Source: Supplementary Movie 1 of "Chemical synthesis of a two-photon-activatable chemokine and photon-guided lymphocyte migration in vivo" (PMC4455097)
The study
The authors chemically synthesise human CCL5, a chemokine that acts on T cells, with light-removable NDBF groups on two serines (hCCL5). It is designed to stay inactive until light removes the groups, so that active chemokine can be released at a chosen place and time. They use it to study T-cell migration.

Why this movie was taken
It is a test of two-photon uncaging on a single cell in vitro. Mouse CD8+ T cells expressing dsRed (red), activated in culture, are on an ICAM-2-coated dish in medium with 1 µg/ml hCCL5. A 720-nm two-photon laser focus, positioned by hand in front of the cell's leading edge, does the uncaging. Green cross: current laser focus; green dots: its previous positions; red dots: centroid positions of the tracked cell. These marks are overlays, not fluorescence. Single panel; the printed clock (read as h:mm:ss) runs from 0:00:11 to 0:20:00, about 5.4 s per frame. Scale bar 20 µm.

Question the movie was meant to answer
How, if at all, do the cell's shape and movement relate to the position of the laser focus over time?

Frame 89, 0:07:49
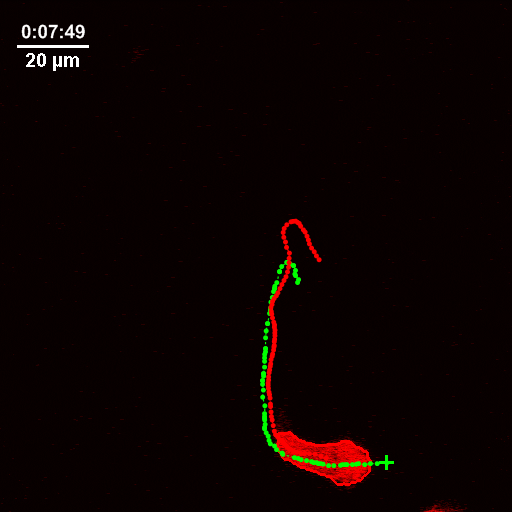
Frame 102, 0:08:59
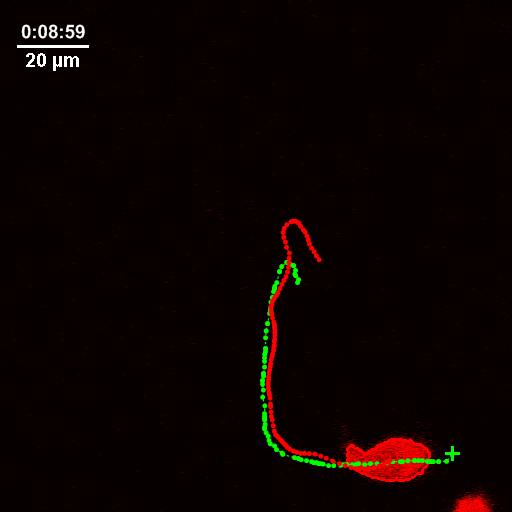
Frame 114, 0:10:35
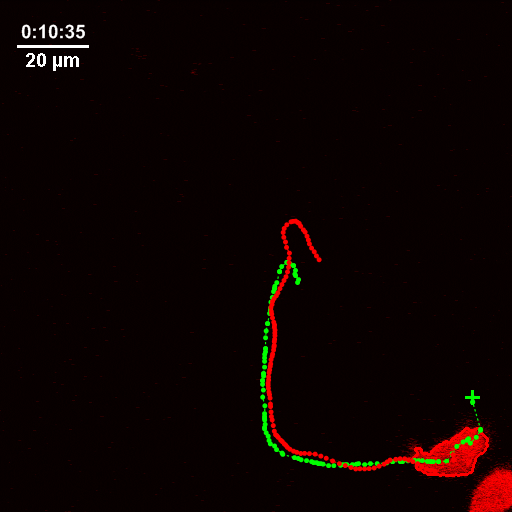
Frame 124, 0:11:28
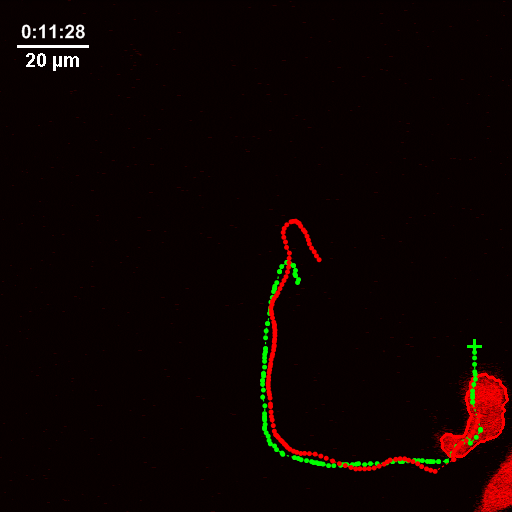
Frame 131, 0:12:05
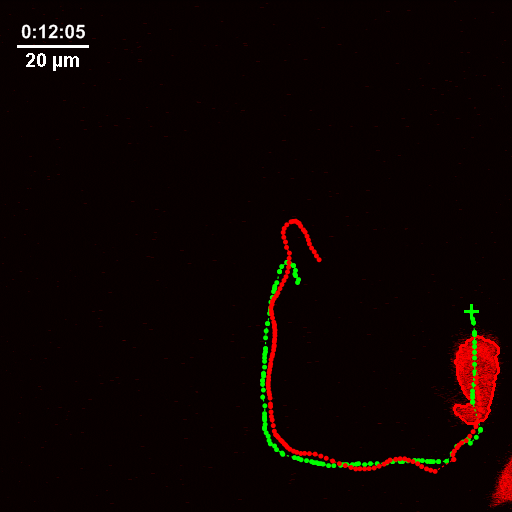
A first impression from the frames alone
After each turn, the cell pushes out again along its pre-turn heading, opposite a uropod that has not yet realigned. Seen: after turn 1 the tail knob points back off-axis (about 8:27). The body bulges off the focus line, and at 9:31-9:52 the front slants the same way, which is the heading held before turn 1. After turn 2 the uropod is a side hook (11:28-12:48), and the lobes at 12:32 and 13:09 grow from the opposite flank, along the pre-turn-2 heading. After turn 3 the knob stays tilted (18:03-19:44), and the escape lobe at 19:17-20:00 grows roughly opposite it, close to the pre-turn-3 heading. Each deviation starts about 1-2 min after the front has turned. The earlier notes treat these as unrelated lobes, front wandering or a spontaneous escape. Known: in leukocytes the myosin II-rich rear stabilises polarity and can bias where a front forms. Inference: the uropod may store the old axis and compete with the CCL5 cue, so a turn is not complete until the rear realigns. The final escape would then be a relapse to the old axis. There are only three turns in one cell. The first deviation is confounded by a neighbouring cell, and during 18:03-18:51 the cell stays near the focus line without deviating toward the old heading.

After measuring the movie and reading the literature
Steered T cell's off-line lobes: memory not shown
After each of three laser-steered turns this T cell's tail lags behind its front and the cell later bulges off course, but overall growth points along the old heading after only one of the three turns and does not follow the tail's angle reliably, so a memory stored in the tail is not shown.

A T cell chasing a point of released chemokine must turn its front and then bring its tail round. The first reader proposed that the lagging tail stores the old axis and makes the cell push out again along its former heading. The tests that would decide this, a tail marker, an inhibitor and turns of both senses, do not exist in this movie, so cause is untested.

The lag is seen after 3 of 3 turns, with the tail axis a median of 54-69 degrees behind the cue during them. The bulges are seen too. Their directions give weaker support: in 1 of 6 post-turn windows, the final escape, net growth lies within 20 degrees of the old heading. A flank bulge near 13:09 also points that way by eye, and my measure, which follows the largest new patch, can miss it; counting it gives 2 of 3 turns. Growth lies within 20 degrees of the tail axis in 2 of 6 windows, 3 by eye. The escape is about 67 degrees off that axis. The 9:31-9:52 slant lies beside a neighbour and before about half a minute missing from the clock.

All turns share one sense, so old heading always means the cell's right, where growth lies in 75% of frames anyway. Two lobes appear with a roughly aligned tail. Tail tilt correlates with growth error at zero lag, where both share an angle, but shows no significant prediction at 6-18 frames; power is low. A sideways wobble of 1.3-1.9 minutes appears on all four legs, but without a null it is only suggestive.

Old-direction swings recur in 1 of 3 steering movies. In Movie 9, two swings checked began off the tail axis, the second about 80 degrees off it just beforehand, though its tail was still some 50 degrees short of the cue and the lobe itself distorts the axis later. In Movie 8 an off-axis tail persists without relapse, but that cell slows. Movie 7 does not relapse.

The source paper names and counts such hesitation as C-turns. Figure 2a stops before the escape and does not remark on the tail. The nearest opened work, PMC8595366, already shows reversion to the original polarity and a myosin-dependent refractory rear in neutrophil-like cells.

I favour front-led turning with a dragged tail and one competing front (about 60%); tail memory is about 15%. This applies to one cell only.

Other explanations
1. Uropod stores the old axis (first reader), about 15%. For: tail lag in 3 of 3 turns; the escape; the flank bulge at 13:09 by eye; push within 20° of the tail axis in 2 of 6 windows. Against: old heading in 1 of 6 windows by measurement; escape well off the tail axis; on-cue advance after turn 3; Movie 8; Movie 9.
2. Memory of the old heading held elsewhere than tail angle (old-front residue, MTOC, signalling), about 10%. For: escape direction; Movie 9 keeps a ruffling old front and returns near its old heading. Against: two events, and Movie 9's focus stays to one side.
3. Change of cue, desensitisation or neighbour contact, about 15%. For: a neighbour is close at 9:31-9:52; desensitisation is untestable. Against: the focus gap before the escape is 6-10 µm, slightly above the movie median of 6.6 µm, and closed to 4.7 µm only at frame 216, after the lobe began. The somewhat long gap does not exclude a weaker cue.
Not exclusive of these: a constant right-hand bias (cell or operator). All turns here have one sense, so it cannot be separated in this movie. Movie 9's final swing is to that cell's left, which is against a universal bias.

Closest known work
Nearest opened: PMC8595366. HL60 neutrophil-like cells in channels with optogenetic receptor activation at the rear: 7% flip transiently and revert to the original polarity, and RhoA/ROCK/myosin II makes a strong rear refractory. Same: return to the former direction, rear-dependent. Differs: one-dimensional reversal, other cell type, reversion after the stimulus ends. It describes Prentice-Mott 2016 (directional memory from long-lived cytoskeletal asymmetries), which I did not open. PMC10150694 (opened): competing fronts in HL60 cells at channel forks, with local commitment of fronts and rears. PMC4455097 (source, opened): the C-turn class in the same T cells. PMC4982870 was not available. Left as new: only the angle measurements in this one cell; no mechanism.

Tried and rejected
One common rule for all three deviations: not supported, since 1 of 6 pushes lies along the old heading. Loss of focus as the cause of escape: no clear gap change, not excluded. Wobble as sufficient cause: only suggestive, because autocorrelations on short legs went beyond -1, the later period estimate was detrended and no null was run. Automatic tail tip fails in the main movie at frames 111-113 and in Movie 8 after frame 49; those angles were not used. DIC masks in Movies 7-9 include halo; I estimate their angles as good to about 15°, not measured. Flank-lobe direction was not measured separately from front growth. The neighbour was not tracked.

